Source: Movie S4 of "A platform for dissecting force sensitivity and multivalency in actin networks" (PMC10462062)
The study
The authors build an in vitro system from purified proteins (no cells) to examine how myosin forces affect actin-binding proteins in actin assemblies. They engineer linkers carrying two capping proteins, designed to join two actin filaments by their plus (barbed) ends.

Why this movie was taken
It tests a modular version of the linker, CPC-DNA, whose two halves are held together by base-paired DNA. Chicken muscle actin filaments mixed with CPC-DNA lie on a coverslip randomly coated with myosin-5, a plus-end-directed motor, with ATP. Single panel, TIRF microscopy, inverted contrast: F-actin (fluorescent phalloidin) is black, half-CPC-DNA 1 magenta and half-CPC-DNA 2 cyan. Arrows were added by the authors to point out filament pairs joined by the linker; they and any change in their colour are annotation, not signal. Images were taken every 2 s; the printed clock runs from 00:00 to 07:36 (read as min:s). Scale bar 10 µm.

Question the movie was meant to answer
Does the DNA-based linker join filaments into pairs, and how do the filaments and the two linker halves behave while the motors are active?

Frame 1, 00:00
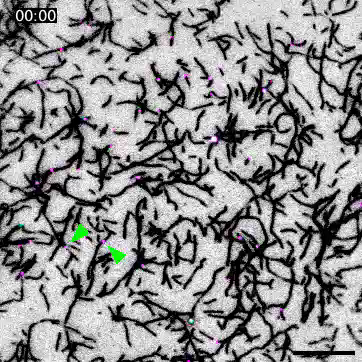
The system is a gliding assay built from purified proteins. Each actin filament is polar, and anchored myosin-5 walks toward its plus end using ATP, so filaments should glide minus end first with the plus end trailing. Capping protein binds plus ends tightly, so CPC-DNA, with one capping protein on each DNA-paired half, should couple two filaments tail to tail. Motors on each partner would then pull away from the junction, loading the capping protein–actin bonds and the DNA duplex in series. The movie asks whether such pairs form, and whether they hold, turn or come apart under that load.

At the start, the surface carries a dense mat of filaments, many only a few micrometres long, with others overlapping in bundles and star-like clusters. Half-CPC-DNA 1 appears as sparse puncta, several at filament tips or junctions, while half-CPC-DNA 2 is less obvious; a few spots seem to contain both halves, and rare ones mainly half 2. Most filaments show no linker, so any pairs are a minority. The authors mark two candidates, but in this crowding, a spot where filaments meet could also be a chance crossing. One frame cannot show gliding; coordinated movement around a persistent spot would be stronger evidence of linkage.

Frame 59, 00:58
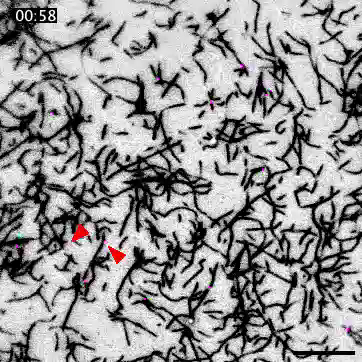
Myosin-5 remodels the mat slowly at first: for about 35 s most actin stays in place, probably because crossings and opposing motors hold it. Many short filaments then change position or orientation, while longer bundles, such as the curved one on the left, keep their outlines. The star-like cluster near the centre persists to about 00:48, then opens into a loose mesh by 00:58. A bright spot with both linker halves at its edge does not move as it opens, as expected for surface-held material.

Half-CPC-DNA 1 lies where short filaments radiate in two small stars in the upper middle. That fits several plus ends gathered at a linker cluster, though polarity is not visible.

The second marked pair looks the more convincing: a half-1 spot lies between a long and a short arm in line. The short arm is still there at 00:52 and gone by 00:56, while half 1 stays at the end of the long one. Half 2 cannot be followed, so capping-protein release and duplex opening both remain possible. At the first pair an arm leading away from a cluster fades between 00:42 and 00:52, but crossings obscure it. The marks change at 00:38 and 00:50, just before these losses; the authors' legend says this announces rupture. Other puncta thin out gradually, through bleaching, detachment or video compression.

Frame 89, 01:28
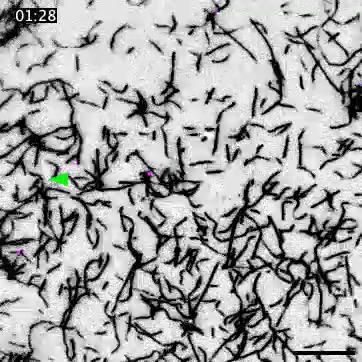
Myosin-5 keeps pulling the mat apart: crowded filaments in the upper field and the central tangle give way to separate short filaments with clear gaps between them. Gliding probably disperses them, though some may break or lift out of the TIRF field. Crossings resist longer, since the curved bundle on the left thins but keeps much of its outline.

One dense clump in the upper middle opens by 01:08 into a star that stays in place to 01:28. Filaments joined at their plus ends and pulled outward by motors would balance like this, but no linker punctum marks its hub, so entanglement or an aggregate is equally possible. Half-CPC-DNA 1 holds its place beside the central tangle from 01:18, whereas the two smaller half-1 stars noted earlier have dispersed, which weakens the case that they were stable linker hubs.

The authors mark a new candidate pair on the left, but neither a distinct junction punctum nor both halves can be resolved there.

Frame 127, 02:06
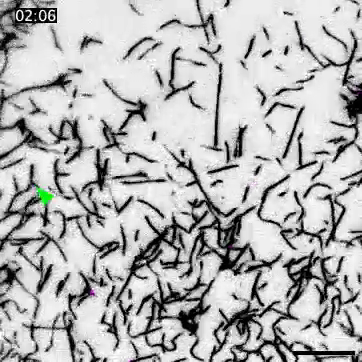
Myosin-5 pulls apart structures that had resisted it. The curved bundle on the left, stable until now, opens into separate strands, so its crossings delayed dispersal but did not prevent it. The central tangle is drawn out into longer filaments. In the lower middle, straight filaments converge on a dense hub from about 01:34. One long arm is still there at 02:00 but gone by 02:06, which fits tension building and then releasing by slippage, breakage or detachment. A bright linker spot lies at that hub and has kept the same position since 00:00, when it also showed half-CPC-DNA 2, so surface-held linker material may be snaring filaments there; entanglement could add to it.

Half-CPC-DNA 1 stays at the central tangle until 02:00, then disappears as its surroundings rearrange. It may have detached, moved or bleached; without half 2 visible there, this is not evidence of duplex opening. Another half-1 spot settles beside a lower-left clump. The upper-middle star stays in place but has fewer arms.

The authors mark a new candidate on the left, where a faint trace of linker signal touches a filament end, but its two halves cannot be resolved.

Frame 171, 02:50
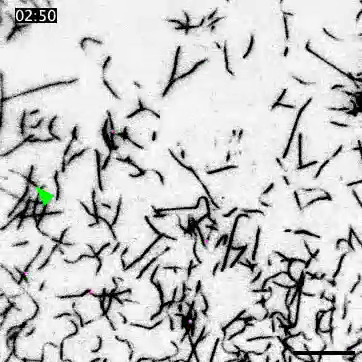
Myosin-5 keeps dispersing loosely crossed filaments, while a few linker-marked sites hold. The diagonal bundle left of the central tangle contracts into a clump by 02:20, stays compact to about 02:34, then opens into separate filaments by 02:50, probably as motors reorganise and overcome its crossings. At the central tangle, a long arm reaching toward the upper right stays nearly straight to 02:28. By 02:34 it has bent and separated from the tangle but remains nearby as a curved filament, as expected when a loaded contact lets go and tension is lost, though the failed contact is not visible.

The half-CPC-DNA 1 spot at lower left stays put throughout. From 02:28 a curved filament lies on one side and a star of filaments on the other, the arrangement expected when opposed pulls balance at a linker, although fixation to the glass would look similar. In the compact lower-middle clump, the spot fixed there since the start shows both halves again from about 02:20. Their balance fluctuates, which fits both halves in a linker aggregate but not duplex opening, since compression alters small spots.

At the marked candidate, filaments gather into a crossed array, obscuring any pair.

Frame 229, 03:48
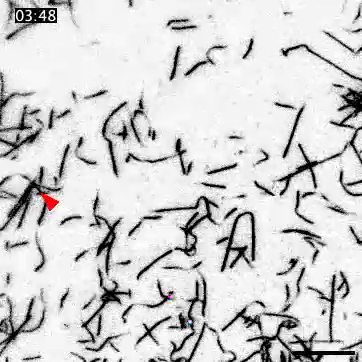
Myosin-5 keeps clearing loosely held filaments, but another population appears stalled. Several straight filaments in the upper middle, centre and right hold nearly the same positions, and a hairpin below the centre, formed by 03:18, keeps its shape. Inactive motors or contacts with the glass probably pin them.

The half-CPC-DNA 1 spot at lower left drops out of view by 03:00 but returns at the same site at 03:24, so the gap reflects faint or compressed signal rather than linker loss. An unchanging site favours linker stuck to the glass over a balanced pair, and its neighbouring star persists, which entanglement alone could explain. In the lower middle the filament clump thins, but at 03:48 signal from both halves remains at the same site, suggesting intact linker or a mixed aggregate stuck to the surface.

A half-1 spot now sits where two filaments meet at an angle nearby, a plausible pair needing coordinated movement as support. The authors re-mark the left candidate at 03:22, which their legend uses to announce imminent rupture. Its filaments have narrowed into a converging fan, and neither partner's release is resolved by 03:48.

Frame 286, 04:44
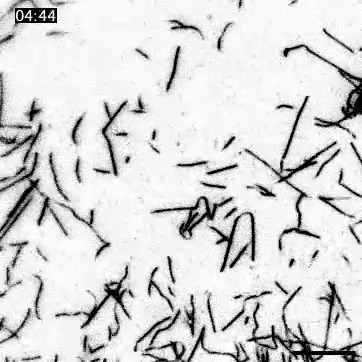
Myosin-5 strips filaments from entangled sites while stable contacts hold others. At the marked left candidate, half-CPC-DNA 1 appears beside the fan's apex at 03:52. An arm leading away from that apex is gone by 03:54, while the fan stays, as expected if a loaded link let go; crossings hide which contact failed. Above the lower-left star, a column of crossed filaments opens into a loop by 04:16 and parts from the hub by 04:20. A filament bridges the gap again at 04:30, is drawn straight by 04:32 and is gone by 04:40, yet the hub stays put. This favours an entangled or surface-attached hub shedding filaments as motors pull them free. The hairpin barely moves, consistent with stalled filaments.

The angled half-1 candidate fails my test: its spot is gone by 03:58 and the filaments separate without visibly moving together. Another half-1 spot sits at the tip of a short filament at 03:58 and 04:06, as expected for a capped plus end without a partner. Beside the left fan, two filaments form a V with half-1 near its apex at 04:36; the V persists at 04:44 without the spot, so linkage remains unproven.

In the lower middle, signal from both halves stays fixed while neighbouring filaments rearrange, strengthening the case for a surface-stuck linker or aggregate.

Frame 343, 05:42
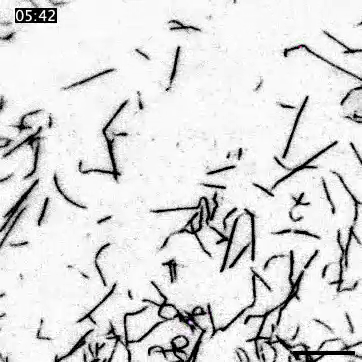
Myosin-5 continues to clear weakly held actin, and some long-lived structures now fail. The lower-left star thins after 04:54 and is gone by about 05:22; since its hub did not last, my earlier surface-attachment option weakens and entanglement fits better. The half-CPC-DNA 1 spot beside it still shows at its old site at 05:28, as surface-stuck linker would. The dense tangle at the right edge unravels into an open loop. The hairpin survives: its bend is faint at 05:30–05:32 but continuous again by 05:34, probably because it briefly lifted from the TIRF field, and its arms barely move.

Near the fixed both-halves spot, filaments curl into small rings, one just below it from about 05:18 and two touching it by 05:42. In other gliding assays this happens when a leading end is held while motors push from behind, so the stuck material is probably an obstacle.

A nearby half-1 spot stays partway along a stationary filament from 05:04, as a balanced tail-to-tail pair could appear, though fixation remains possible. Half-1 also marks a long-standing kink at upper right, but only faintly around 05:42, so that linkage is tentative.

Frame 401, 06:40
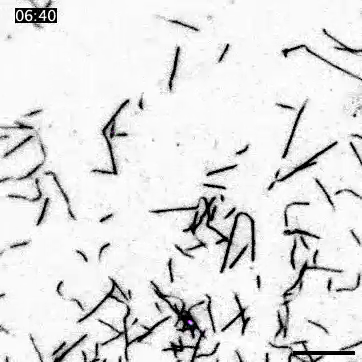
Myosin-5 keeps sorting mobile actin from stalled actin, and most remaining loose bundles give way. The parallel filaments at the left edge disperse, and the long lower-right bundle is in short pieces by 06:30. The central tangle holds its core but feeds out one strand by 05:52 and another that lengthens to 06:20, each soon lost, as if motors draw filaments free one by one. The hairpin stays pinned, with its bend continuous.

Signal from both linker halves stays at the lower-middle spot throughout, although half 2 is weak. The two rings touching it open by about 06:00, while the one below opens and curls again until about 06:16; filaments then gather around the spot into a dense clump by 06:30. This suggests a sticky, surface-held aggregate capturing gliding filaments; the halves remain together, but one linked pair cannot be isolated.

Half-CPC-DNA 1 is no longer visible at the upper-right kink or on the nearby stationary filament, yet both shapes persist, favouring surface pinning over linkage.

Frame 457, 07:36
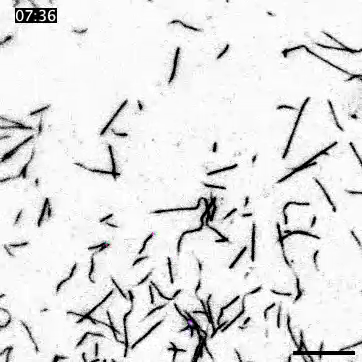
Myosin-5 now loads, straightens and ruptures the most convincing pair in the movie. At 06:54 half-CPC-DNA 1 sits at the free end of a filament reaching out from the central tangle. By 07:02–07:04 a second, shorter filament continues from that spot, and the two lie in a shallow bend. By 07:12 the bend has been drawn into a nearly straight line about 1.5 µm away, as expected when motors pull tail-to-tail partners taut. From 07:14 to 07:26 the linker spot holds still to within about 0.1 µm between a short arm (about 3.5 µm) and a long one, with a hint of half 2 at the end. The authors re-mark it at 07:14, and by 07:28 the line is gone: spot and most of both arms vanish within 2 s, leaving a faint fragment of about 2 µm until 07:30.

At 07:36 a short filament about 3 µm away carries half 1 at its tip, as a capped plus end would. It may be the short arm, but it was not followed there and half 2 is not clear, so the failed bond is unknown.

The hairpin's bend and one arm vanish at 06:46–06:52, return in place by 06:56 and are lost again by 07:04 while the other arm stays pinned. Because they can return, lifting from the TIRF field is as likely as breakage. The lower-middle spot stays put as its actin clump loosens, again favouring a surface-held aggregate.

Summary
Anchored myosin-5 uses ATP to walk toward actin plus ends, so filaments should glide minus end first. CPC-DNA should join two plus ends through capping proteins and a DNA duplex, and motors on the partners would then pull that junction in opposite directions. At 00:00 actin forms a dense, tangled mat with sparse linker spots, and it moves little for about 35 s. By 01:28 the upper field has opened into separate short filaments. Crossings delay dispersal: the left bundle fails by 02:06 and the lower-left star by about 05:22. Actin-covered area falls from about 29% to 5%, probably through gliding away and detachment, with fading possible. From about 03:48 a second population stands out, barely moving and probably held by inactive motors or the glass. In the lower middle, a bright linker spot stays fixed from 00:00 to the end, at times showing both halves, while actin gathers and loosens around it, so it is probably a surface-held aggregate. One pair is drawn straight by 07:12, holds still, and ruptures between 07:26 and 07:28.

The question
The movie supports pairing, in a minority of filaments. In the best case half 1 sits at one filament's end at 06:54, a second filament continues from it by 07:04, and the pair straightens together by 07:12. The junction then stays fixed for 12 s before spot and arms are lost within 2 s. This fits tail-to-tail joining under opposed pull, although polarity is not shown and half 2 is only hinted at. An earlier marked pair, with half 1 between two arms in line, loses its short arm by 00:56 while half 1 stays on the other filament. The left candidate loses an arm at its apex by 03:54, in a crowd. The authors' marks change just before each of these losses, as their legend states. In their companion movie with CPC, a straight pair with linker between its arms holds for about 7 min and then parts just as abruptly. Whether capping protein–actin contacts or the DNA fail first cannot be told here, because half 2 is not followed through a rupture. Pairing efficiency cannot be judged.

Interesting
1. A filament carrying linker may capture a second plus end during the assay. Half 1 is at a free end at 06:54 and lies between two arms by 07:04. Low to moderate confidence, since the partner may already have been attached but outside the TIRF field. Test: image faster with polarity-marked actin and follow capped ends until they meet.

2. Half 1 can stay with one filament after its partner leaves, as at 00:56, and it marks a free tip at 07:36. Either the other capping protein released actin or the duplex opened. Low confidence. Test: track both halves of single pairs through rupture, varying duplex length and capping-protein affinity.

3. Filaments curl into rings near the fixed linker spot from about 05:18 to 06:16. A snagged leading end with motors still pushing could cause this. Low to moderate confidence. Test: compare ring frequency near and away from linker aggregates, and after removing aggregates by centrifugation.

